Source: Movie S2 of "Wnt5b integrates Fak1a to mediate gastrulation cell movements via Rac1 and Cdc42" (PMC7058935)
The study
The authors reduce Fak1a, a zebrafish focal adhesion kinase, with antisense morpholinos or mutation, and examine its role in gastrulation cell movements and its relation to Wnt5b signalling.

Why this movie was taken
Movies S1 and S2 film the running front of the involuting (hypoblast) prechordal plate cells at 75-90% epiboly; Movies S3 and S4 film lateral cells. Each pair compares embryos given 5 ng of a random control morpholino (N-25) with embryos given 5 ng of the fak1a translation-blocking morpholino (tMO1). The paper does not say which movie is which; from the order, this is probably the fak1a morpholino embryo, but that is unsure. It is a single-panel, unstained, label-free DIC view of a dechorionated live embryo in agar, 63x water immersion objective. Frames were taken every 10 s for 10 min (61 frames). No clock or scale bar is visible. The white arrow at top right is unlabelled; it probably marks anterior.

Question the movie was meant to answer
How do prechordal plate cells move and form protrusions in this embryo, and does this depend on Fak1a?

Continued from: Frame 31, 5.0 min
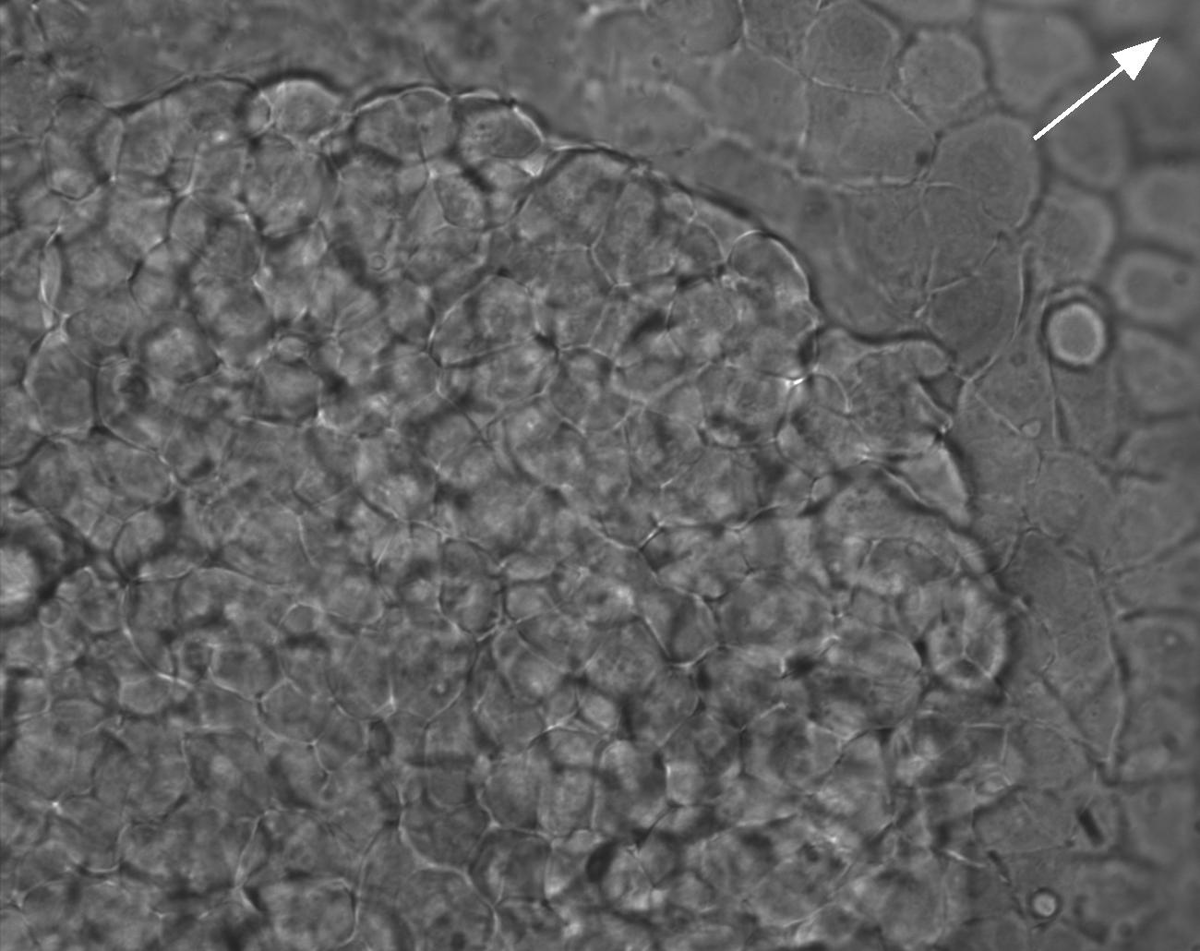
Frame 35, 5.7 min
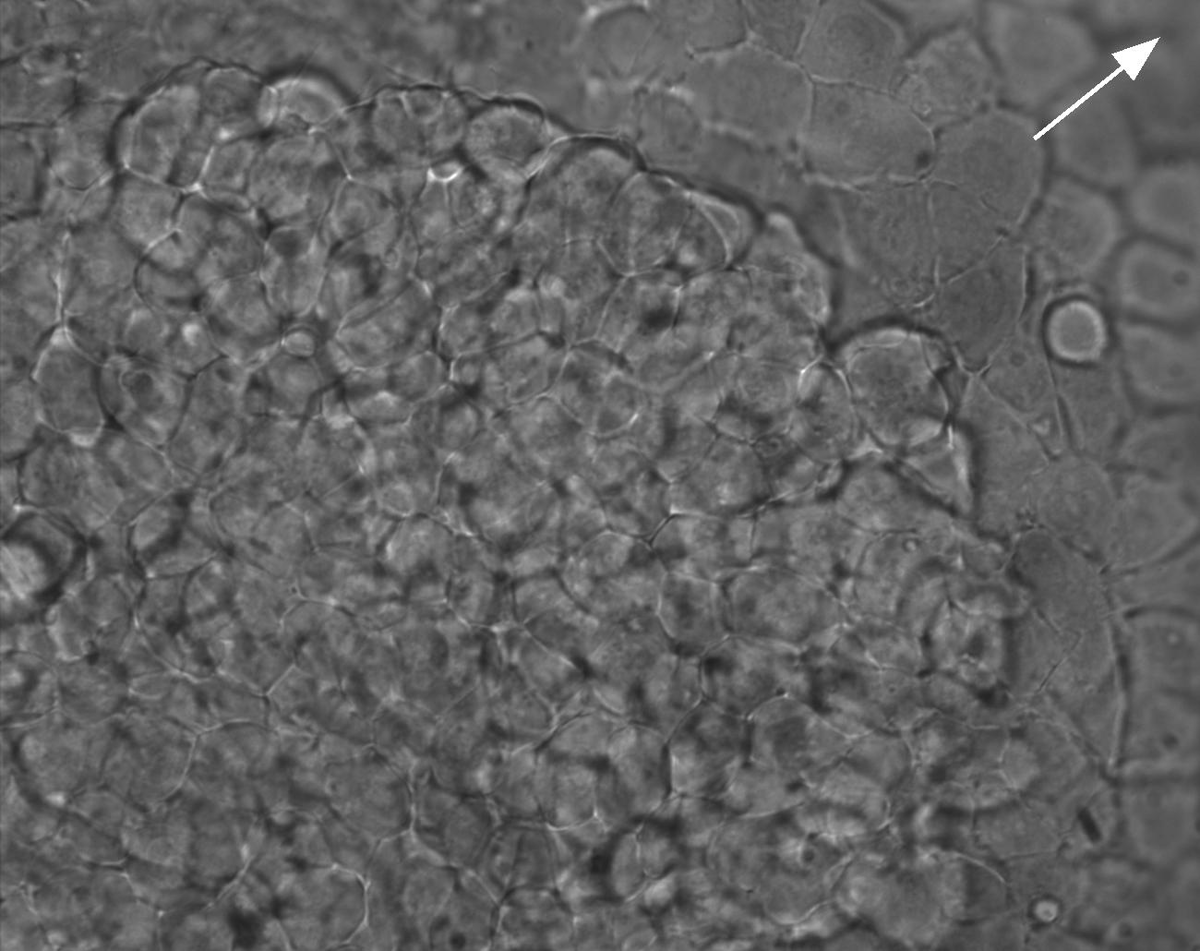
The edge cell that sent out the finger-like process now fills that space with its body, so reach is followed by occupation. The process loses its distinct tip over about 20-30 s. By 5.5 min a clear cap has swollen from the cell's forward side, and about 10 s later it has thinned to a crescent as granular cytoplasm moves up beneath it. The cell ends large and rounded, its outer edge about where the process tip had been. This fits a bleb filling with cytoplasm under pressure, perhaps after the process gripped, although refocusing exaggerates the rounding. It qualifies my last note: the body lagged, but only briefly.

The triangular neighbour stays anchored in place and narrows slightly. Nearer the middle, smooth margins draw into pointed, clear extensions, and the front there gains roughly a quarter of a cell diameter. On the far flank, one cell keeps its rounded clear cap. All these cells remain attached, and they mix blebs with pointed protrusions, which by itself does not reveal Fak1a status.

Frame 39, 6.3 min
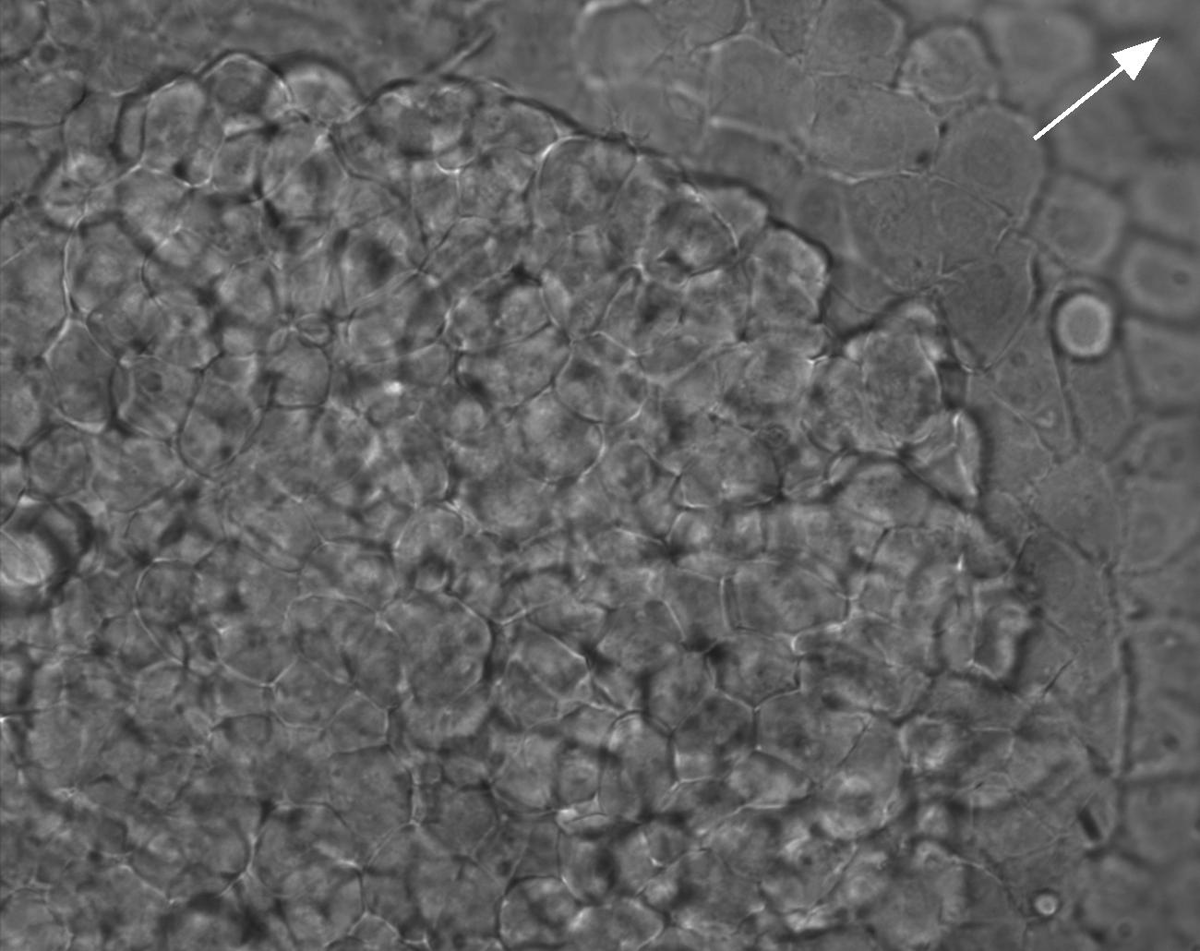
The leading cells go through another reach-and-fill cycle while the tissue stays connected. The large edge cell that had rounded up becomes angular, rounds again, then in the last 10 s raises a clear, pointed peak on its forward side, with fine hair-like processes at the tip. One cell thus alternates between rounded and pointed protrusion within a minute, probably as cortical pressure and actin-driven extension take turns.

Nearer the middle, the pointed extensions become blunter and one now contains a granular cell body, so filling after reaching is not unique to that one cell. The triangular neighbour keeps its shape, and below it another edge cell shows a clear lobe.

On the far flank, a thin, straight process about half a cell long comes into view within 10 s, pointing forward. It resembles a filopodium, though refocusing could have revealed it.

Movement is not confined to the edge. The large cell behind the lower flank and the interior around it both move along the arrow by about a tenth of a cell diameter in 40 s, at least twice as far as the flat cells ahead. The large edge cell's body moves less, so this part of the margin temporarily lags the cells behind it.

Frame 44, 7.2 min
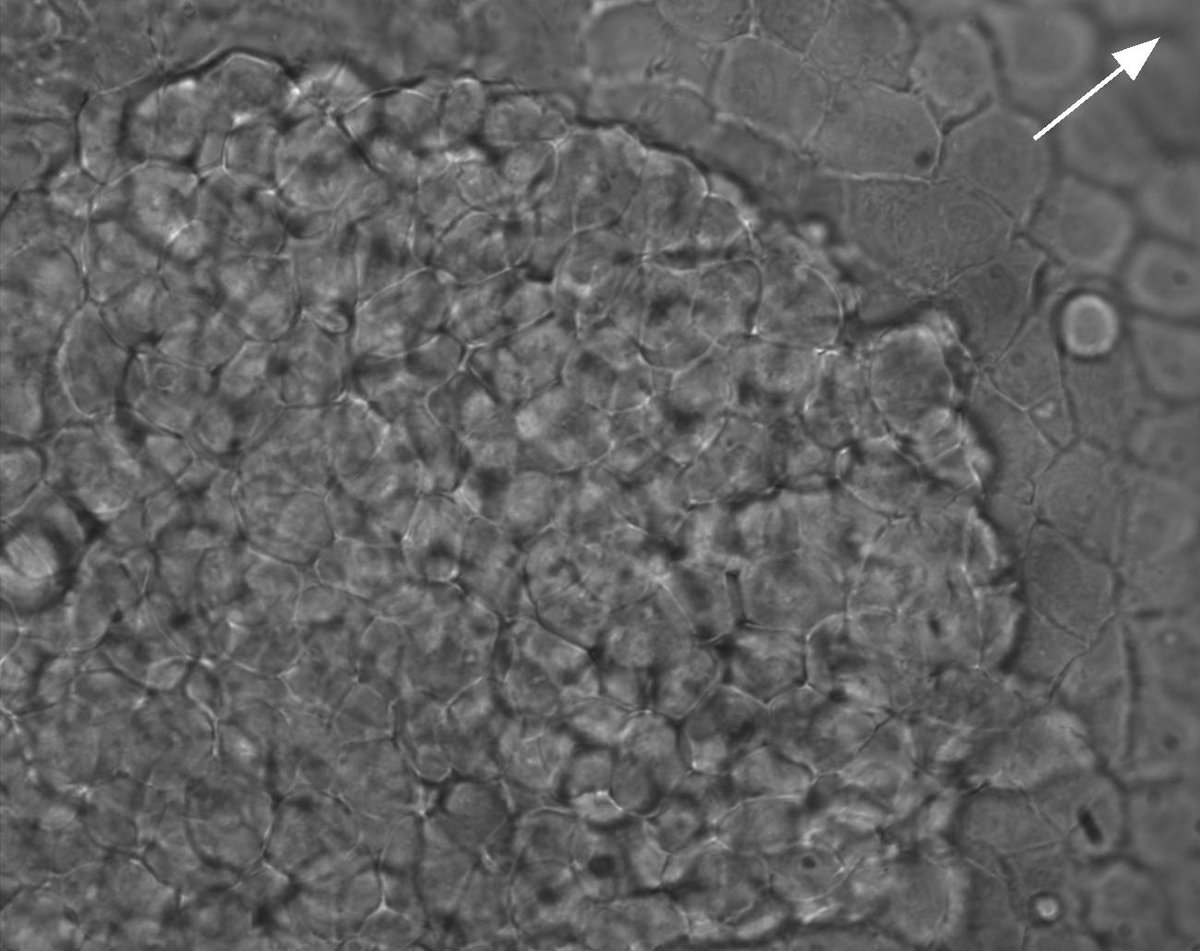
The leading cells are breaking up their larger protrusions into small lobes and clear fringes while closing gaps along the shared margin. A small round lobe pops out near the middle of the front within about 10 s, probably a bleb, then flattens into an irregular fringe. The dip between that cell and the large edge cell becomes shallower. The large cell loses its pointed peak and now carries several small, clear lobes, while its body advances about a tenth of a diameter.

Its triangular neighbour, long stable, holds its shape until about 6.7 min, then becomes irregular and merges into the margin. Its "anchored" look was therefore temporary, and loss of grip or tension is one possible cause. Below it, a lobe appears by 6.5 min and fills a dip, leaving a nearly continuous edge.

The far-flank filopodium-like process disappears within about 10 s, through retraction or defocus. A large interior cell keeps several contacts as it is carried along the arrow by a little under a tenth of a diameter; the tissue around it moves slightly farther, and the flat cells hardly at all. Steady carriage with retained contacts fits collective migration, while much of the quick change in outlines is probably refocusing.

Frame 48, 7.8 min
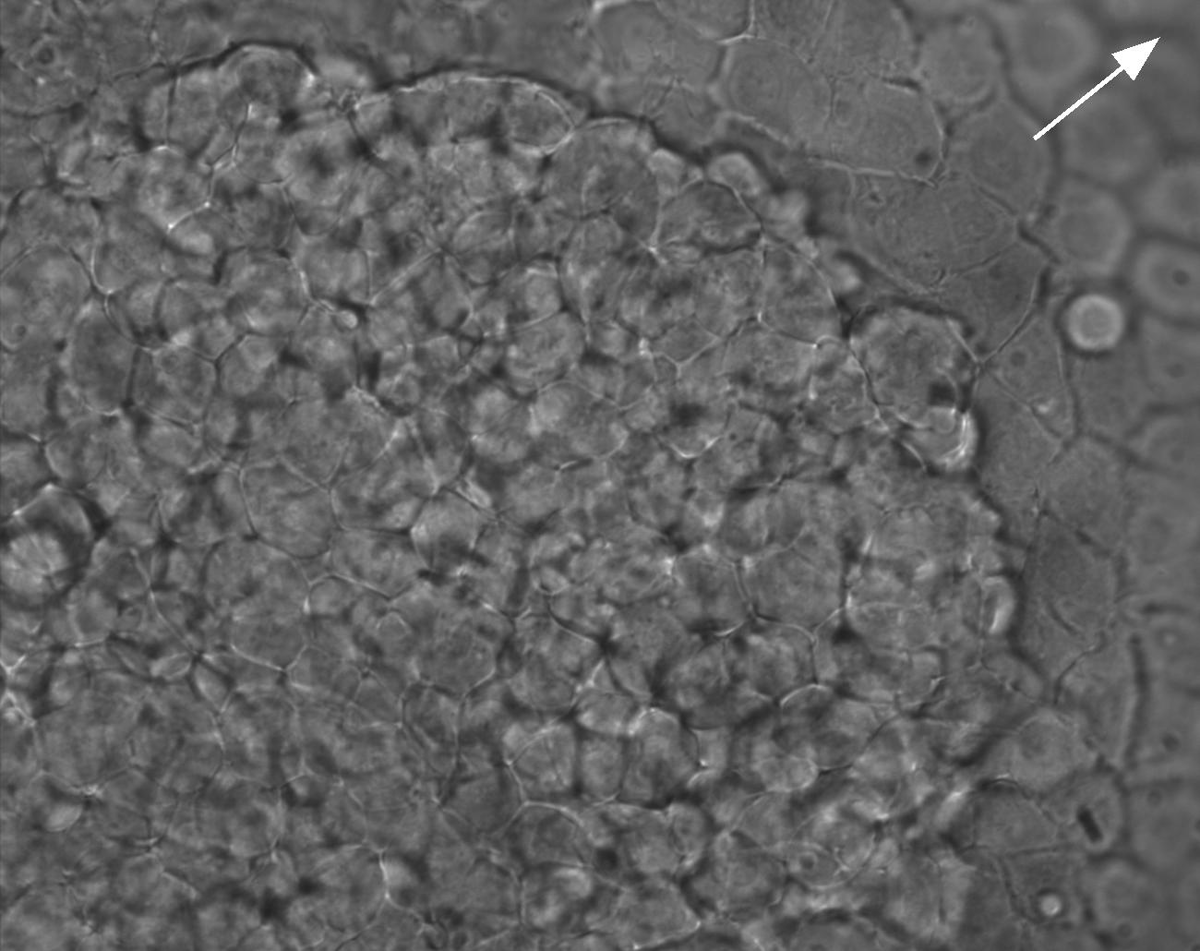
The large edge cell is blebbing and refilling. Its fringe of small lobes gives way to a clear outer cap, separated by a thin curved line from granular cytoplasm. By 7.8 min, granules reach much of the outer margin and that line is no longer distinct. This fits membrane lifting off an actin cortex that then breaks down, letting cytoplasm in, although DIC cannot identify the line as actin. On its lower side, a lobe rounds up by about 7.5 min and stays bright-edged for at least 20 s; it could be a bleb or a separate small cell.

The neighbour nearer the middle raises a broad cap within 10 s, then loses it over about 20-30 s, leaving small round lobes. The cleft between the two is distinct again, so the gap closing I described was temporary.

Net displacement of the margin is slight, but the tissue behind moves along the arrow by only about a tenth of a cell diameter in these 40 s, as it has throughout. A small gain is therefore what the plate's steady pace predicts, and is not a sign that protrusion is failing or that Fak1a is lost.

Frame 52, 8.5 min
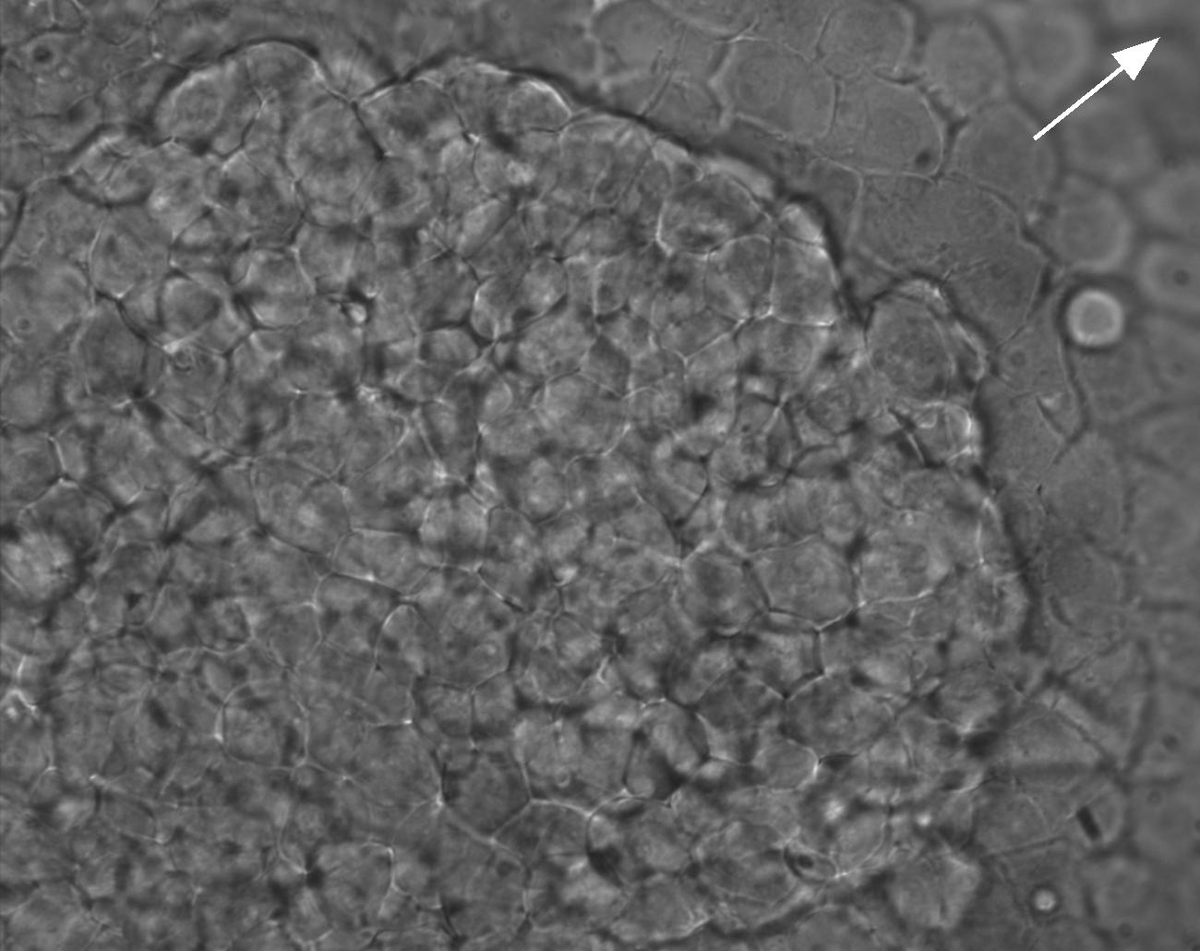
The leading cells are converting small lobes into broader, filled margins while remaining attached. On the flank below the arrow's axis, one edge cell's clear crescent gives way within about 10-20 s to a rounded, granule-filled lobe. By 8.5 min this blends into a nearly continuous margin with only slight outward gain, consistent with a bleb filled by cytoplasm and retained.

Nearer the middle, the earlier round lobes flatten. A small new lobe appears by 8.2 min and spreads along the edge into a long, clear cap over about 20 s. The large edge cell draws out a pointed corner by 8.0 min, which then breaks into an irregular clear fringe around a rounded granular body, so its protrusion keeps renewing while its body moves less than a tenth of a diameter. The bright-edged lobe below persists throughout, making a transient bleb less likely and a separate small cell more plausible.

A large interior cell travels along the arrow by about an eighth of a diameter, at the same pace as the surrounding tissue, and keeps its main contacts. Shared movement with lasting contacts supports cohesive migration rather than rapid neighbour exchange, whatever the Fak1a level.

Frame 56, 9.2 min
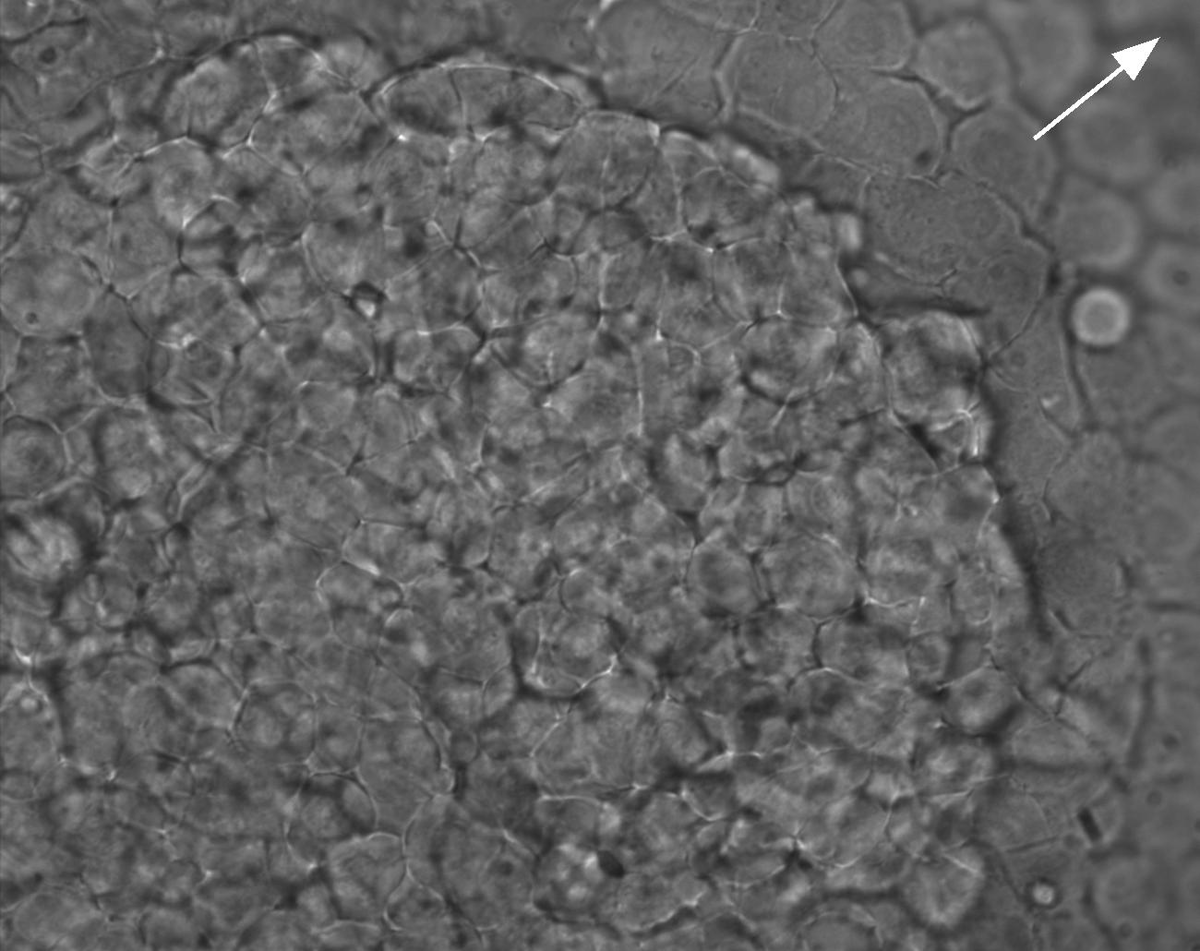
The edge cells are trading positions of protrusion: the large edge cell draws in its membrane while its neighbours nearer the middle push out. Its irregular fringe smooths into a cap by 8.8 min, and its forward margin then lies flat, about a third of a cell diameter further back, with a sharp outer corner left. Cortical contraction or lost grip could draw the margin in, though a focus shift may exaggerate the change. The granular body does not retreat, so the protrusion is withdrawn rather than the cell.

Nearer the middle, the long clear cap swells into a rounded lobe by 8.8 min, then spreads along the margin again, so it is remodelled rather than lost. Beside it, a small lobe juts out within about 10 s at 9.0 min and is still there at 9.2 min, consistent with a new bleb. The bright-edged lobe below the large cell persists, but becomes narrower with spiky edges.

Behind this exchange the tissue keeps its pace, about a tenth of a cell diameter along the arrow in 40 s, with the flat cells moving about a third as far. Local withdrawal therefore does not interrupt collective advance.

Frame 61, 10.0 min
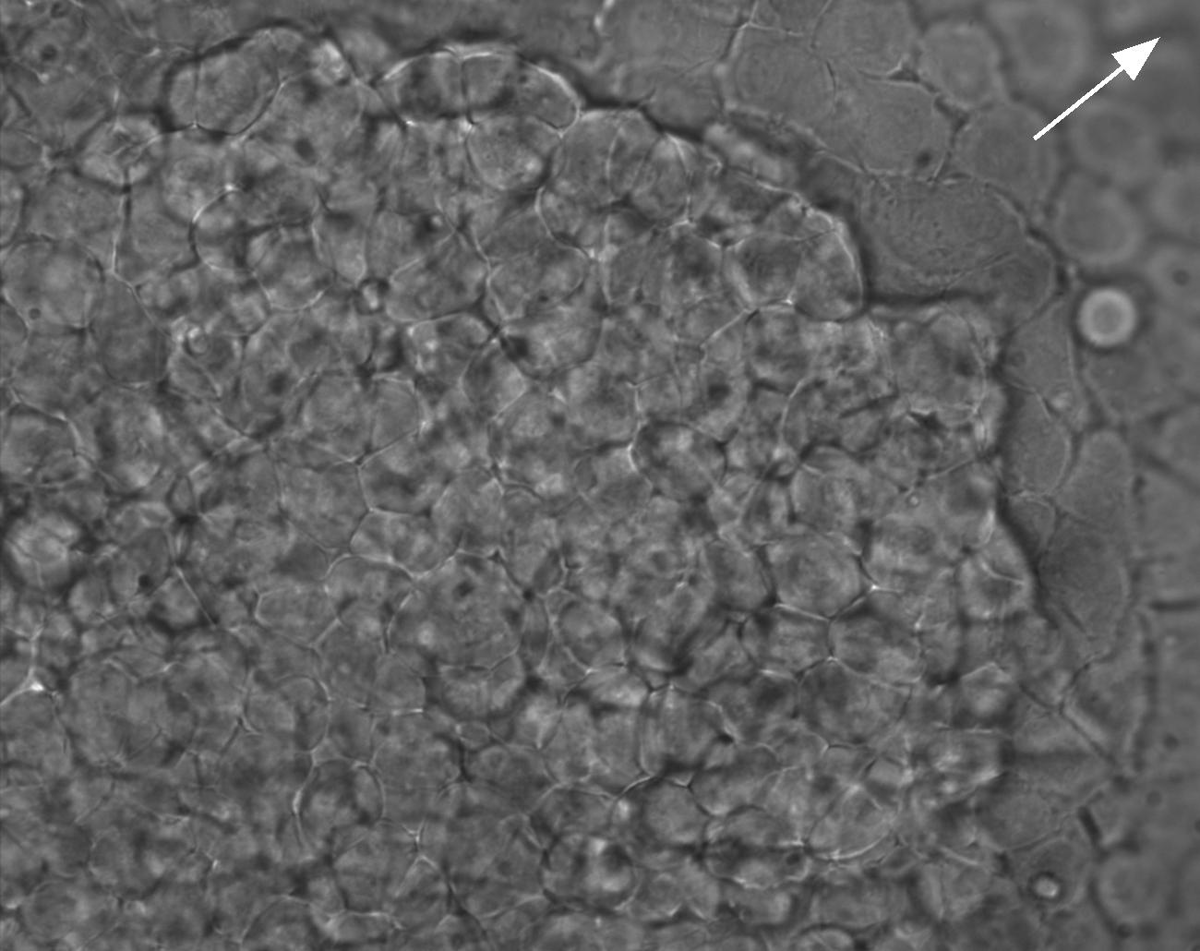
The leading cell just nearer the middle than the large edge cell completes another bleb-and-fill cycle. Its small lobes merge into one smooth clear crescent by about 9.7 min, which thins over the next 20 s as granular cytoplasm reaches the margin. The arc is retained with slight outward gain, so protruded space is kept, probably because cortex reassembles beneath the membrane. The long clear cap beside it persists as a flattened lobe.

The large edge cell, which had withdrawn its forward margin, spreads a broad, irregular clear skirt around its forward and outer sides by about 9.7-9.8 min, up to a third of a diameter wide. Its ragged edge looks more like a sheet-like protrusion than a round bleb, and it narrows by 10.0 min. The bright-edged lobe below loses its separate outline in a similar clear fringe, which weakens my small-cell reading, though defocus could hide a cell.

The interior still moves along the arrow, by about an eighth of a cell diameter in these 50 s; one large cell lags at about half that but keeps its main contacts. The recording ends with a cohesive tissue, constantly renewed protrusions and steady collective advance. It cannot show whether Fak1a loss has altered that advance.

